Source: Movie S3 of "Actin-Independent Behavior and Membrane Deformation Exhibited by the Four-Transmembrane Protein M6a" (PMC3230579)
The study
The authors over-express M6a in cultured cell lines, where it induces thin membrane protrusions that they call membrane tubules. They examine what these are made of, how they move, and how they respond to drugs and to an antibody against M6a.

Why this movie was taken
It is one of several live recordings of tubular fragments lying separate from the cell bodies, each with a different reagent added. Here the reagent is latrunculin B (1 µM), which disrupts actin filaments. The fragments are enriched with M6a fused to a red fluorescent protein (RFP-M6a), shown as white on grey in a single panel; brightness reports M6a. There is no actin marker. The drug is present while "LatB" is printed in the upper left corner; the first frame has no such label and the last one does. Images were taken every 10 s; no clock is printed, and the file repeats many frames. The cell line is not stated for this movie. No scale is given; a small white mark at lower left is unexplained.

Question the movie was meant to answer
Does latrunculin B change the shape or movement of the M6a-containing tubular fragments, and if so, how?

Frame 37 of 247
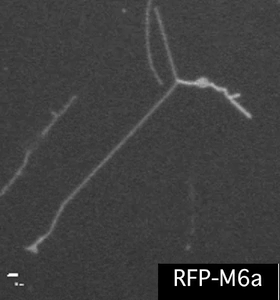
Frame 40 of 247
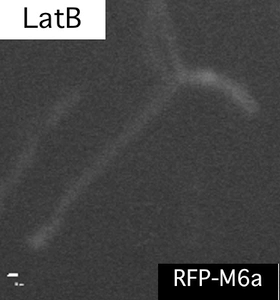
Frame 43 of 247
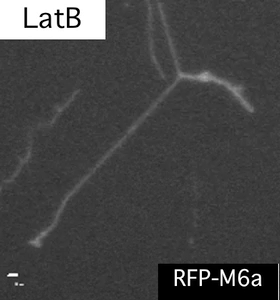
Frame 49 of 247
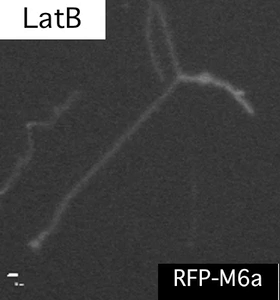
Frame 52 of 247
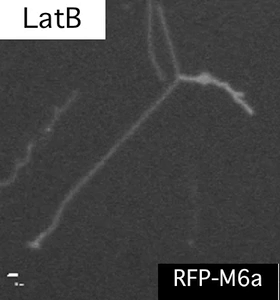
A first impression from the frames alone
A tubule parts just after a sharp fold, close to a stretch that was already faint before the drug. The middle shows a faint gap before the drug (37), is followed again as one line with a cross-piece and sharp corner (49-50), and shows a bright spot with a faint stretch below it (52). By 57-58 two ends move independently. One limb of the upper piece is then lost between 64 and 70, after bending into a V whose vertex lies near the spur. Both losses follow sharp bends, so high curvature at thin or M6a-poor places may promote fission. Neither event shows recoil, consistent with slack tubules and unlike rupture under tension. Latrunculin need not be involved.

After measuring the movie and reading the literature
A loose membrane tube breaks where it was dim
One loose, cell-free membrane tube broke soon after an actin drug was added, near a spot that was already dimmer before the drug; this is a single case, tubes also break without the drug in another movie, and most sharp bends seen were not followed by a break.

The claims that need most caution come first. The match between a dim spot and a break holds for one break in one tubule. The second loss in the same tubule was at normal brightness. The cause was not tested: there is no lipid dye, no flow measurement and no exposure control, and the match could not be measured in the other movies.

M6a draws membrane into thin tubes, and pieces of these can lie in the dish without a cell. In Movie S3 one loose piece breaks 3-5 images after latrunculin B first appears. The file holds about 83 different images, mostly shown three times each. The tubule is one line early on and has a sharp corner at 49; 52 is unclear; two ends are separate at 55. At 58 the pieces measure 67 + 67 px against 131 px before, so no shortening is visible, although lengths scatter by about 12 px.

The gap at 37 is mostly movement or defocus. Beneath it is a stable dim site around 63 px from the upper end, present from the first sharp images. It is dimmer than its flanks in 12 of 12 pre-drug images in a wide window, and none of 39 windows along the neighbouring main tubule is as dim. The largest bend falls at 58-66 px in 7 of 16 images, and the break at about 58-67 px. A thinner waist would be dimmer and bend more (PMC4956757), but this is inference. The middle of a slack tubule bends most anyway, and chance agreement is about one in three by my estimate.

Folding as the cause is weak. All three losses followed a fold, but three of four turns above 40 degrees in this tubule had no break in the next image. The bright right-hand tip bends repeatedly and stays attached; its measured turn reaches 30 degrees in 13 of 27 images and 40 in only 2, so it is a softer counter-case than I first reported. S5 shows a lasting hairpin.

Latrunculin is not needed for breakage in general: in untreated S2 fragments break up between frames 15 and 16, in the step in which a fixed particle leaves. That suggests disturbance of the medium. Whether latrunculin helped in S3 is open.

Passages read in the paper and Figures 2 and 6 do not mention or show these breaks. The nearest opened work, reticulon cutting ER tubules (PMC6876568), involves pulling and recoil. What remains new is one slack tubule parting near a site dim beforehand.

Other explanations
(a) Flow or handling breaks slack tubules with no special weak site: about 0.33. SEEN: reagent dropped into the dish, focus lost at 40; in S2 a particle fixed for 15 images is gone in the same step in which fragments break up. AGAINST: S4 tubules are swept hard at addition without an obvious snap then, though antibody is present. UNTESTED: flow was not measured.
(b) Light damage to a fluorescent tubule: about 0.17. For: breaks after repeated exposure, also with no drug. Against: the brightest branch survives. UNTESTED: no exposure control.
(c) Latrunculin weakens residual actin: about 0.1. For: timing; a few actin-like filaments barely discernible in one EM tubule. Against: drug-free breakage in S2. One treated movie cannot exclude it.
(d) Two overlapping tubules, or already broken with ends touching at 49: about 0.07. Against: one even line in 1-28. The 49 corner lies close to the later ends, so touching ends at 49 are not excluded.

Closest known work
Nearest opened: PMC6876568, reticulon cutting ER tubules in COS-7. Same: a membrane tubule parts in its middle, at a local constriction. Differs: living cell, pulling, and the parts snap apart.
PMC5576516 (opened): BAR-coated tubes are not cut when static, but are cut when elongated. Differs: ours is slack.
PMC4956757 (opened): persistence length and lipid-dye intensity of nanotubes both rise with radius, so a thinner stretch should be dimmer and bendier. Differs: in vitro, lipid dye, no breakage in the passages read.
PMC10534449 (opened): theory that uneven composition favours neck scission; no slack-tube data.
PMC3230579 (opened): source paper; detachment and free ends, not breakage of a free fragment.
PMC9551289, PMC4490561: search abstracts only.
Left as new: one slack, cell-free M6a tubule parting near a site that was dim beforehand.

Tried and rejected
1. Gap at 37 as missing membrane: rejected; part of the signal returns in a wider window and the line is whole at 49.
2. Counting repeated file frames: rejected.
3. 'Both losses at faint places': rejected; 1 of 2.
4. 'A sharp bend is enough': 3 of 4 turns above 40 deg in this tubule were not followed by a break in the next image; the right tip stays attached while bent.
5. My tip-angle measurement in a check was wrong (it picked up a bend near the trace start); replaced by a check, which gives weaker angles, so this counter-case is softer than I first wrote.
6. Dim middle from motion alone: not adequate; present in straight, sharp frames 1 and 13.
7. Frame 4 left out of the paired test because a drifting particle spoils its trace.
8. Recoil: none measurable, but 10-s sampling and length scatter of about 12 px could hide it.
9. Not run: bend or brightness before the S2 breaks, because tubules there cross and leave focus.

